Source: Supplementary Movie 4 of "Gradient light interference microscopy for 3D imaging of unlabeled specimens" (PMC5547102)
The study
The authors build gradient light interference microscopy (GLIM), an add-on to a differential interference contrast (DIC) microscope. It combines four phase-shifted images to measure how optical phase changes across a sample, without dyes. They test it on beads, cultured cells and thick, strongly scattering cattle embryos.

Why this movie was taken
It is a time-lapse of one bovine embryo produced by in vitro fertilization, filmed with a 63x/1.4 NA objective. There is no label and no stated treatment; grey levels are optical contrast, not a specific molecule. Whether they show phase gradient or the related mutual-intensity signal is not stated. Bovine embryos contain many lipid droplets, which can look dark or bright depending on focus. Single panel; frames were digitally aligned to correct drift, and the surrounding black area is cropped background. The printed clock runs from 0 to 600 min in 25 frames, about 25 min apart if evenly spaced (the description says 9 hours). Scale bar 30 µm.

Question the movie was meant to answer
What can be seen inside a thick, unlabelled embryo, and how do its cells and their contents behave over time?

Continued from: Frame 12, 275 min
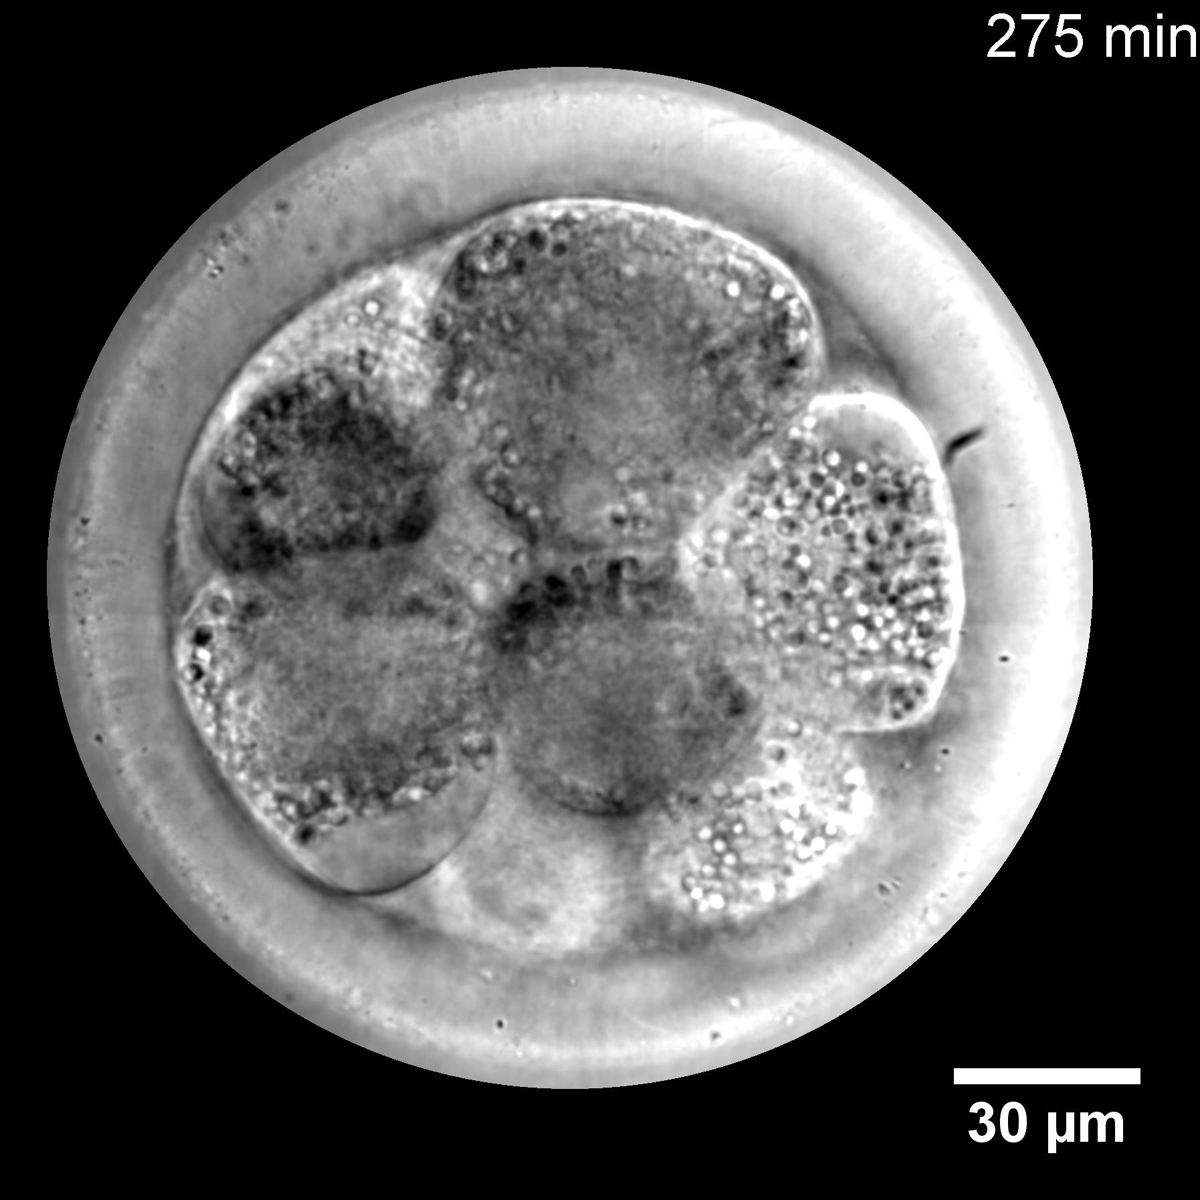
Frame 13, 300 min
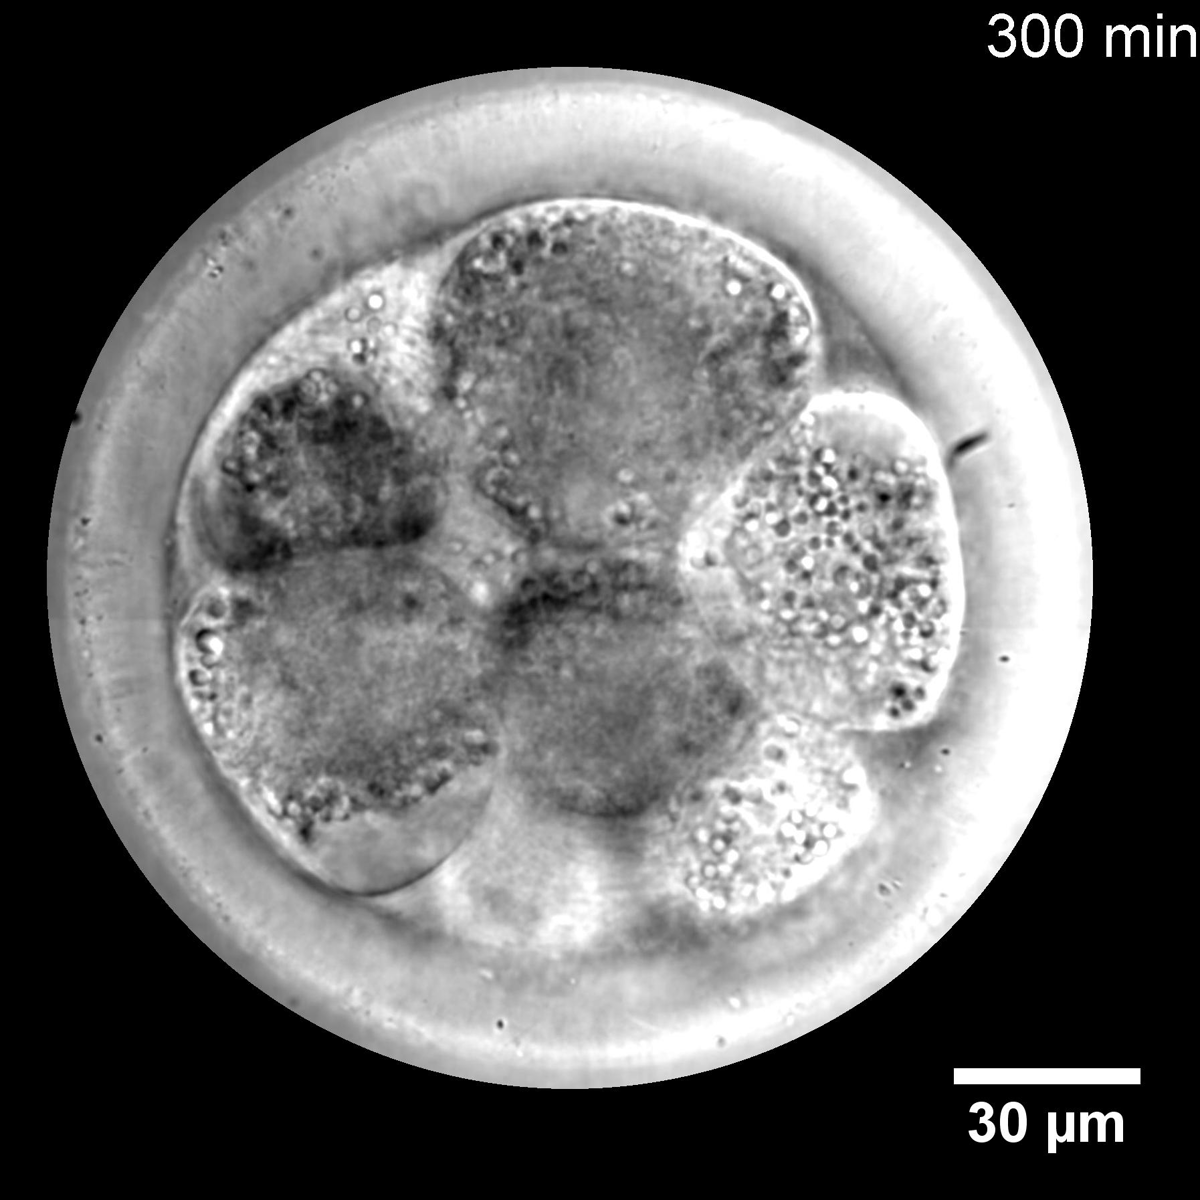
The blastomeres stay undivided and uncompacted at 300 min, halfway through the recording, and still move lipid droplets within regions that keep their places. In the central cell, the bodies facing the uppermost cell change from solid dark to paler rings; several remain in a row beside the central gap, whereas those nearer the right-hand cell become hard to make out. The droplets therefore stay near the border as a population, and their change in contrast probably reflects small movements in depth.

Droplets at the lower-left cell's outer flank likewise change from mostly dark to bright or ring-like, as expected if they move a little in depth. The uppermost cell's two bright droplets keep their contrast, so a uniform focus shift is unlikely to explain all of this; local movement, probably cytoskeletal stirring, fits better. The right-hand cell still mixes its main droplet field, though more droplets hold their places over this step than over earlier ones; its outer cap and lower, inner cytoplasm stay sparse and its lower-edge cluster persists.

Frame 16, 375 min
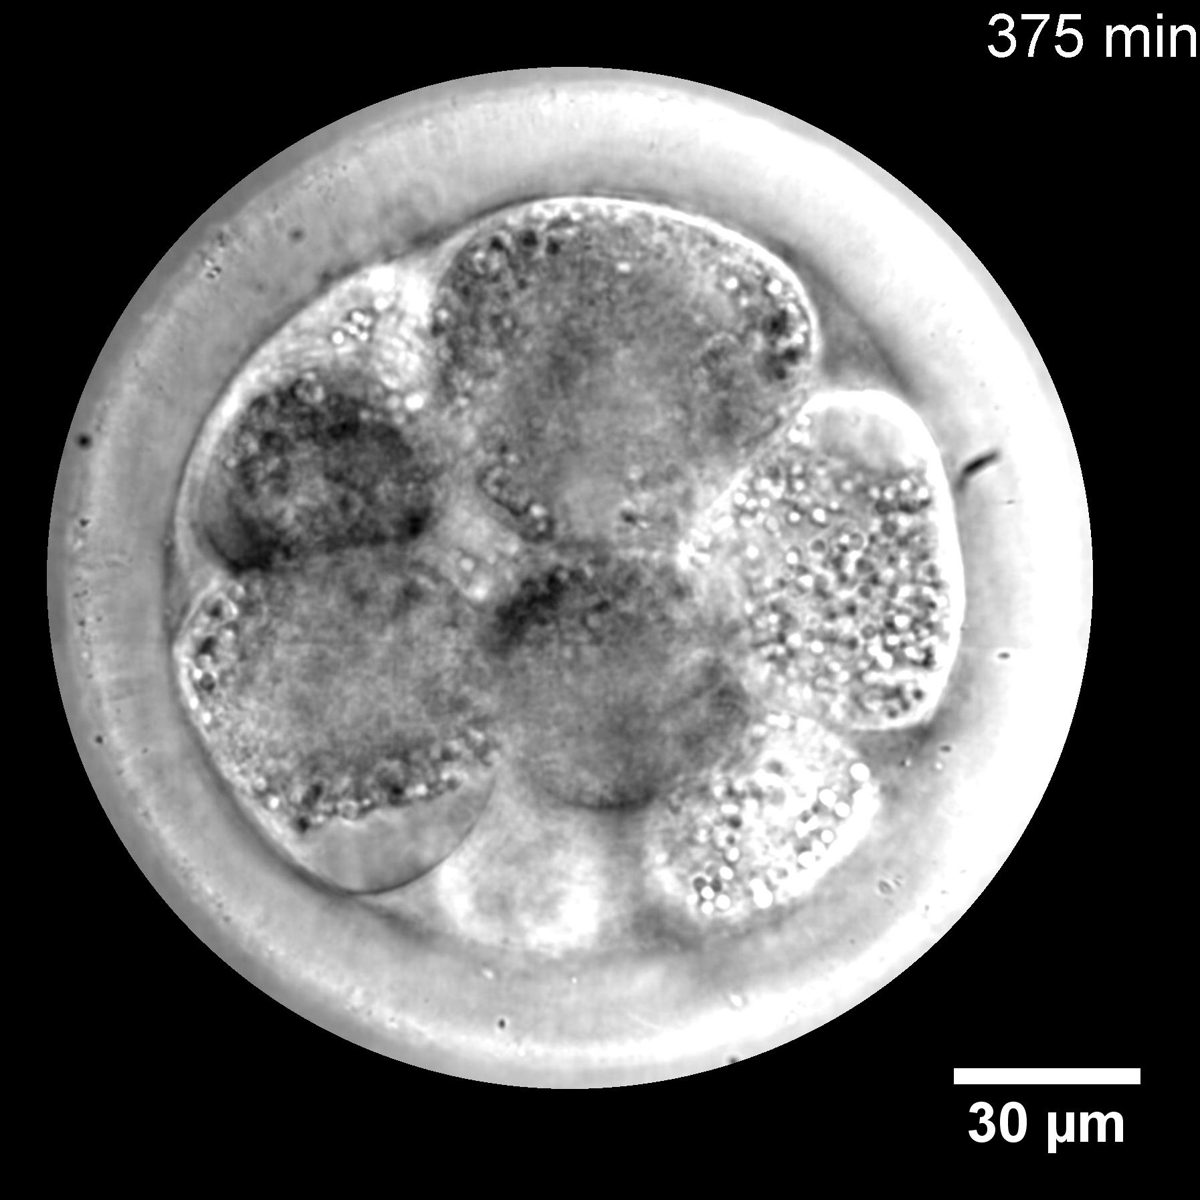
The blastomeres remain undivided and uncompacted at 375 min, but the right-hand cell now redistributes its lipid droplets as a population. Between 300 and 325 min the lower edge of its droplet field moves about 6 µm into the clear lower cytoplasm and then holds there, meeting the lower-edge cluster along the outer flank. By 375 min the outer cap next to the uppermost cell has lost most of the few droplets it had, and the upper, inner part thins out. The whole field has therefore shifted about 3 µm away from the uppermost cell, and the lower cytoplasm I described as persistently clear is not permanently closed to droplets. The lower-left cell's clear margin still holds.

A 6 µm advance in 25 min is a net speed of about 0.25 µm per minute, far slower than motors carry cargo (a myosin in a fungus moves at about 1.3 µm per second, PMC4895713). Slow cytoplasmic or cortical flow, or many short back-and-forth runs, probably explains it better than direct transport, though a tilt or roll of the cell could bring deeper droplets into view. A blurred rounded body between the lower-left and lower-right cells becomes better outlined, with no furrow nearby, so it is probably a deeper cell coming closer to focus rather than a new daughter.

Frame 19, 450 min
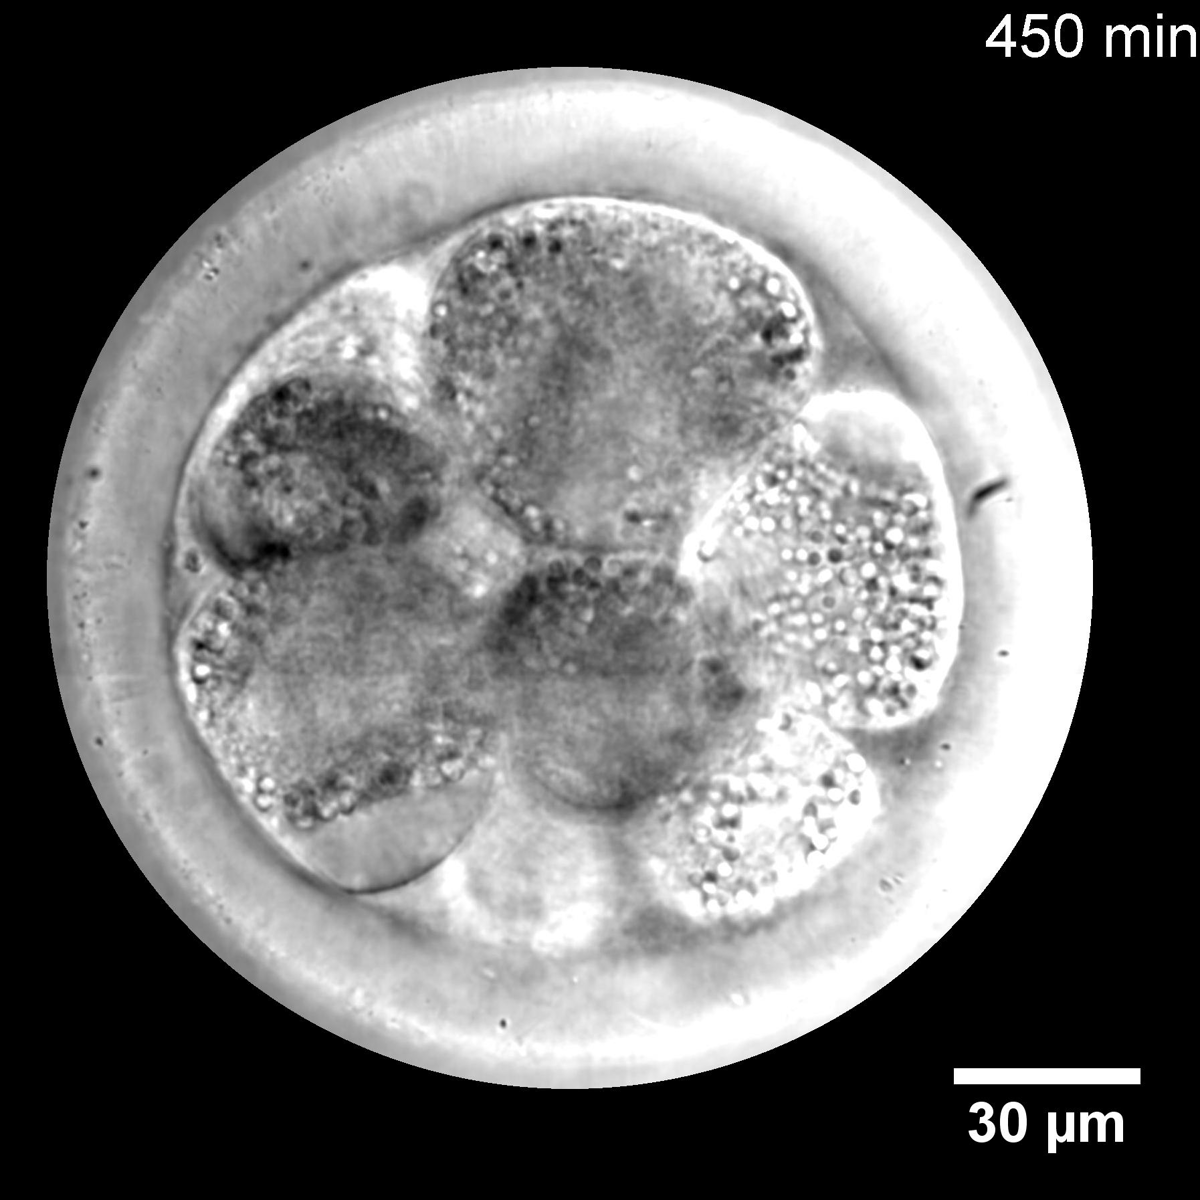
The blastomeres keep mixing their contents without dividing or compacting. Bovine embryos that later form blastocysts commonly pause for about 41 h in the fourth cell cycle, or 33 h in the fifth (PMC3348877), so 450 minutes without cleavage does not by itself mean arrest.

The right-hand cell's shifted droplet field does not go back: droplets stay at the lower end and the outer cap stays almost empty, while a clear patch remains at the inner tip and more droplets line the upper, inner border by 450 min. Its droplets also begin to hold their places: after 400 min over 40% of the local texture stays within 1 µm from one frame to the next, against about a quarter before. Cytoplasmic stirring has therefore slowed here, from a cause the movie does not show. The lower-left cell's clear margin persists.

The central cell keeps its dark patch on the flank facing the right-hand cell, now more compact, while fine curved streaks run just inside its lower edge; these are perhaps gathered organelles and cortical folds. At 425 min a round body about 3 µm across appears in the cleft between the upper-left cell, the lower-left cell and the zona. It could be a shed fragment or something drifting into focus.

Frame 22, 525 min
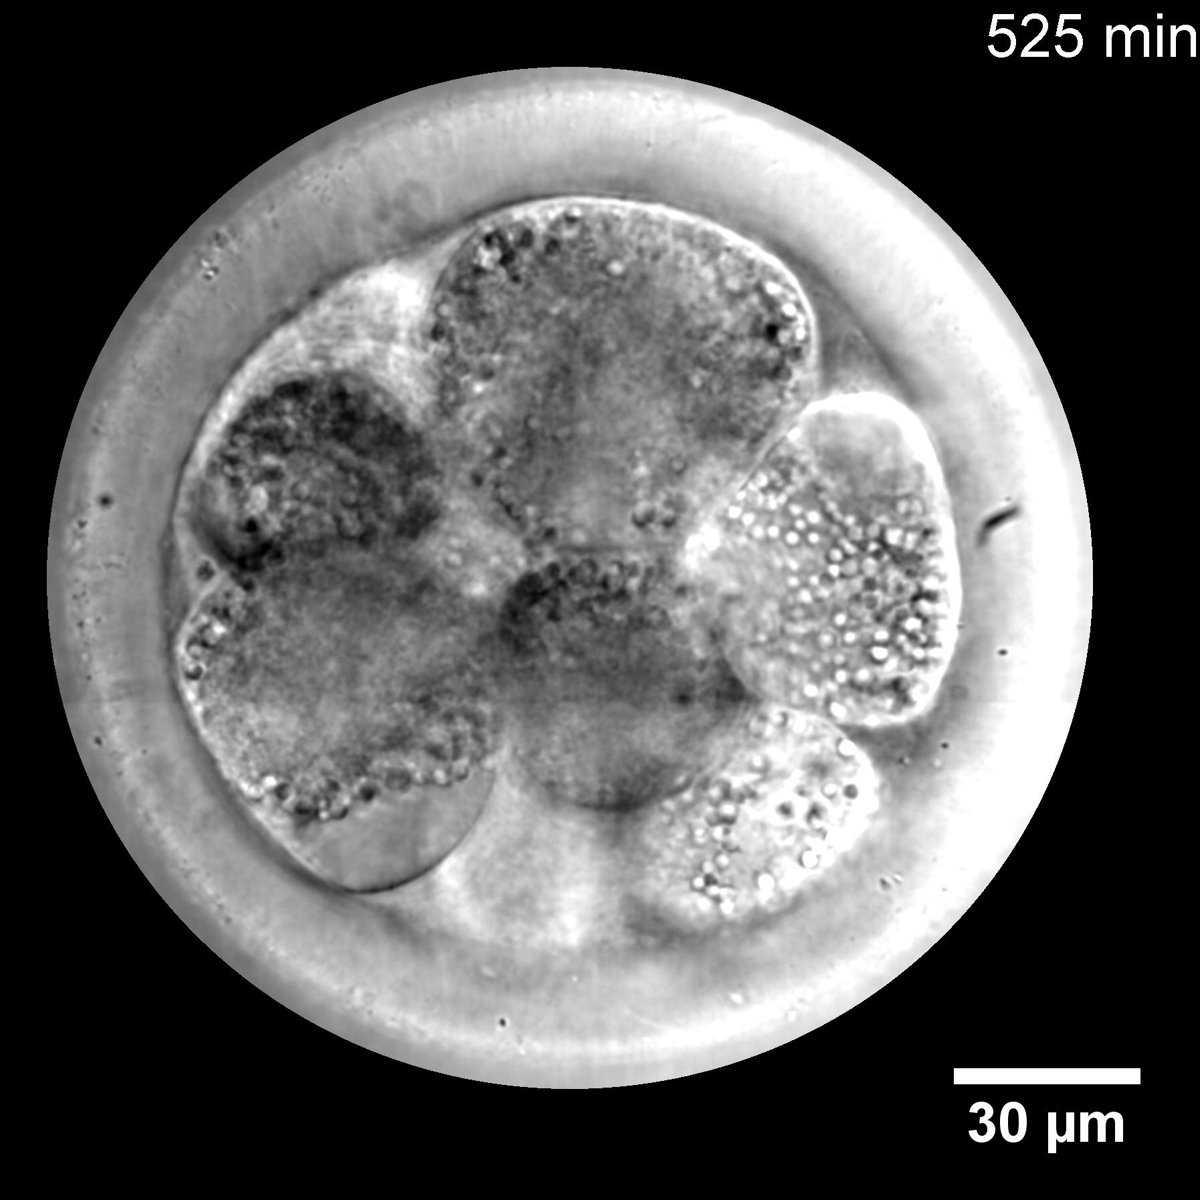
The blastomeres remain undivided and uncompacted at 525 min, and the clearest reorganisation is now in the small cell at the upper left. At 450 min it had a smooth dark crescent beside a rosette-like granular patch; since then the crescent has become mottled with small round bodies, while its outline barely changes. Lipid droplets or other organelles have probably moved into this layer of cytoplasm, though a change in its depth could also reveal them. Nothing identifies the patch as a nucleus. In the pale cell behind it, the last bright droplets have gone from view, leaving smooth, faintly striated cytoplasm.

The right-hand cell stays quieter than before: about half of its local texture now holds within 1 µm over 25 min, so its droplets jostle more than they travel. The lower-left cell's droplets line up more continuously along the border of its clear margin, which supports lasting regional confinement. The central cell keeps its dark flank patch, which broadens into a wedge, but loses the fine streaks seen at 450 min. The deeper rounded body between the lower-left and lower-right cells blurs again, which fits a cell shifting relative to the focal plane.

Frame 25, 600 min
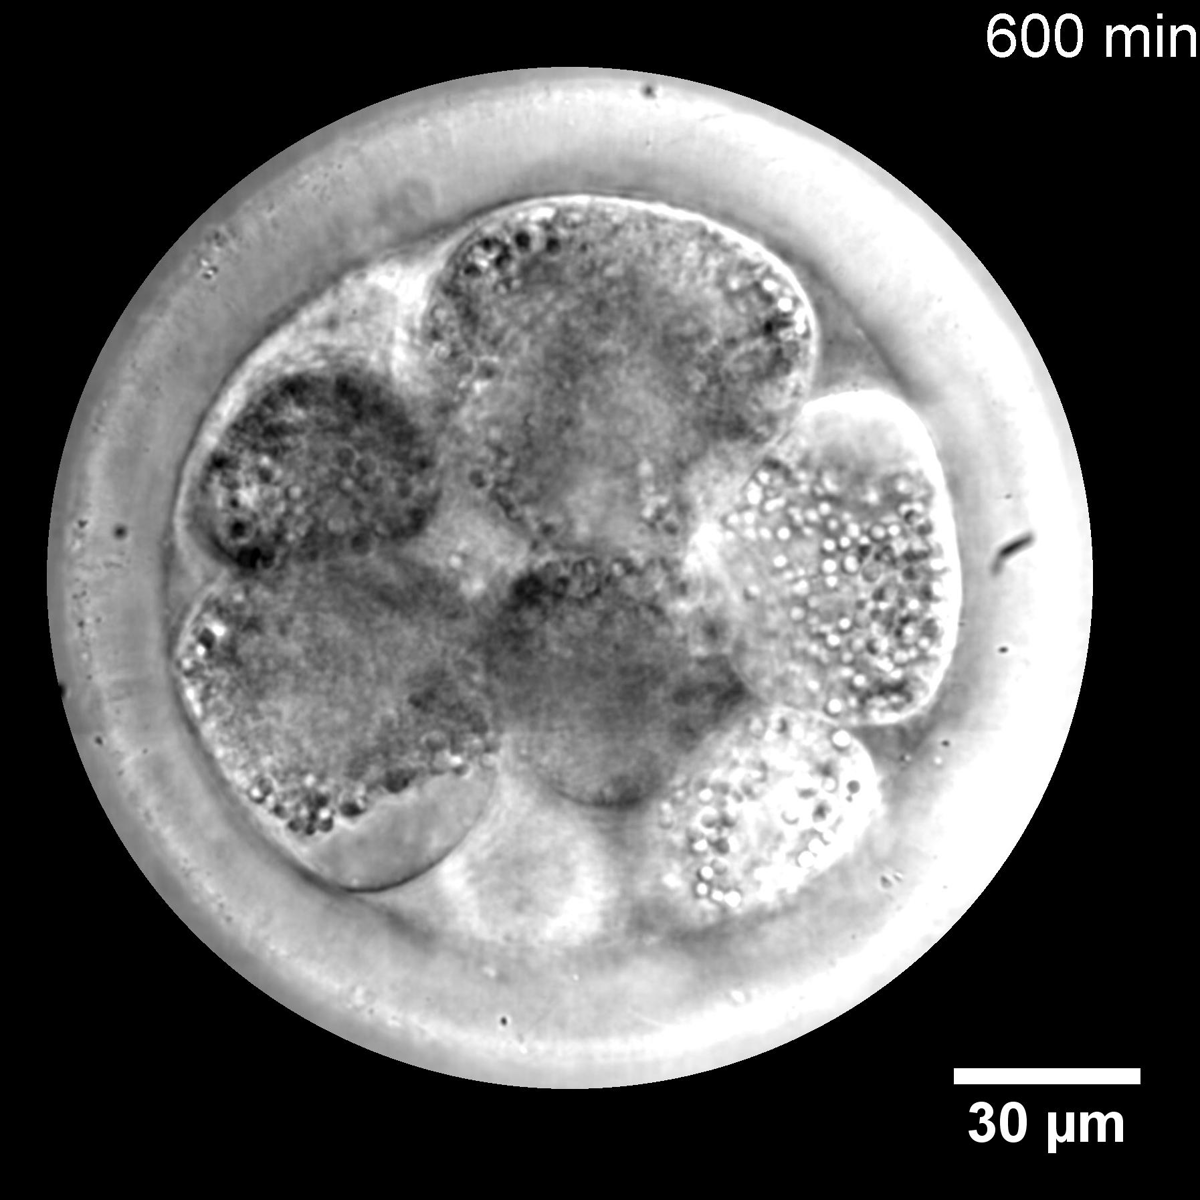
The blastomeres end the 600-minute recording undivided and uncompacted, still rearranging their organelles inside nearly fixed outlines, but more slowly in the right-hand and small upper-left cells than at the start. In the small upper-left cell, the rosette-like patch gives way to separate, ring-like bodies scattered through the lower half, probably lipid droplets mixing or coming into focus. This argues against the patch being a nucleus, although a nucleus could also have left the focal plane. The round body in the cleft below this cell is gone from view by 600 min, so it drifted, shifted in depth or broke down.

In the lower-left cell, the broad droplet band on the inner flank thins to roughly a single row while droplets pile up at the outer end of the border, yet most of the smooth crescent stays empty. I have called this crescent the cell's own clear margin, but a bleb or an organelle-free fragment pressed against the cell would exclude droplets just as well. The deeper body beside it becomes better outlined again, consistent with small shifts in depth. Slowed mixing fits a long pause between divisions or declining activity, and the movie cannot tell progress from arrest.

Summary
This is a cleavage-stage bovine embryo inside its zona pellucida, probably at the eight-cell stage: six blastomeres are clear and two more blurred. No division or compaction was visible through 600 min. That is longer than a typical second or third bovine cell cycle (about 8 to 9 h) but well within the pause of 41 h in the fourth cycle or 33 h in the fifth (PMC3348877).

Outlines changed little while the contents, probably mainly lipid droplets, kept moving within regions. The right-hand cell cleared its lower cytoplasm by 150 min and refilled it mostly between 300 and 325 min. Its outer cap emptied by 375 min, and the field did not return. The lower-left cell's smooth crescent enlarged early and lasted. The central cell kept droplets along its border with the uppermost cell, most distinct at 175–200 and 275 min. Mixing slowed: after about 250 min in the small upper-left cell and after 400 min in the right-hand cell.

Cytoskeletal transport and slow flow probably drive the mixing; changes in depth could mimic part of it. The movie cannot distinguish a long interphase from arrest.

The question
The movie answers it partly. Without labels, it resolves cell outlines, clefts, the zona and individual droplet-like bodies; frames at 0, 150 and 600 min show these. It also shows how contents behave: the right-hand cell at 300, 325 and 375 min records a shift of a whole droplet population, and consecutive frames before and after 400 min show its droplets holding their places more.

It does not securely identify nuclei, spindles, mitochondria or filaments, or give a full cell count, because one plane is shown and contrast is not molecule-specific. At 25 min between frames, most individual droplets cannot be tracked reliably. The paper's week-long movie of another embryo shows that cleavage is plain with this method, so its absence here is real for the cells in view, but says nothing about viability.

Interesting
The lower-left cell's smooth crescent enlarges from about 60–110 µm² in the first 75 min to about 150 µm² by 125 min, and to a peak near 240 µm² at 500 min. I am fairly confident of the clearing, not its cause: cytoplasmic segregation, a bleb or an overlapping fragment. In the week-long movie, a blastomere separates droplets from a smooth margin before the embryo darkens and breaks down, so the crescent might be an early sign of decline; confidence is low. A z-stack with membrane, actin and mitochondrial dyes, followed by later outcome, would help.

Droplet mixing slows in some cells and not others: in the right-hand cell the share of local texture holding within 1 µm over 25 min rises from about a quarter to about half, while the uppermost cell hardly changes. It could be a cell-cycle change, less energy, stiffer cytoplasm or light damage. Faster imaging with an ATP or mitochondrial-potential reporter, and an embryo imaged rarely, would separate these.

Neighbouring cells differ in apparent droplet content: the right-hand and lower-right cells look full, the uppermost and central cells sparse. Unequal inheritance is possible, but confidence is low because depth differs. Three-dimensional imaging with a neutral-lipid dye, followed from the zygote, would test it.

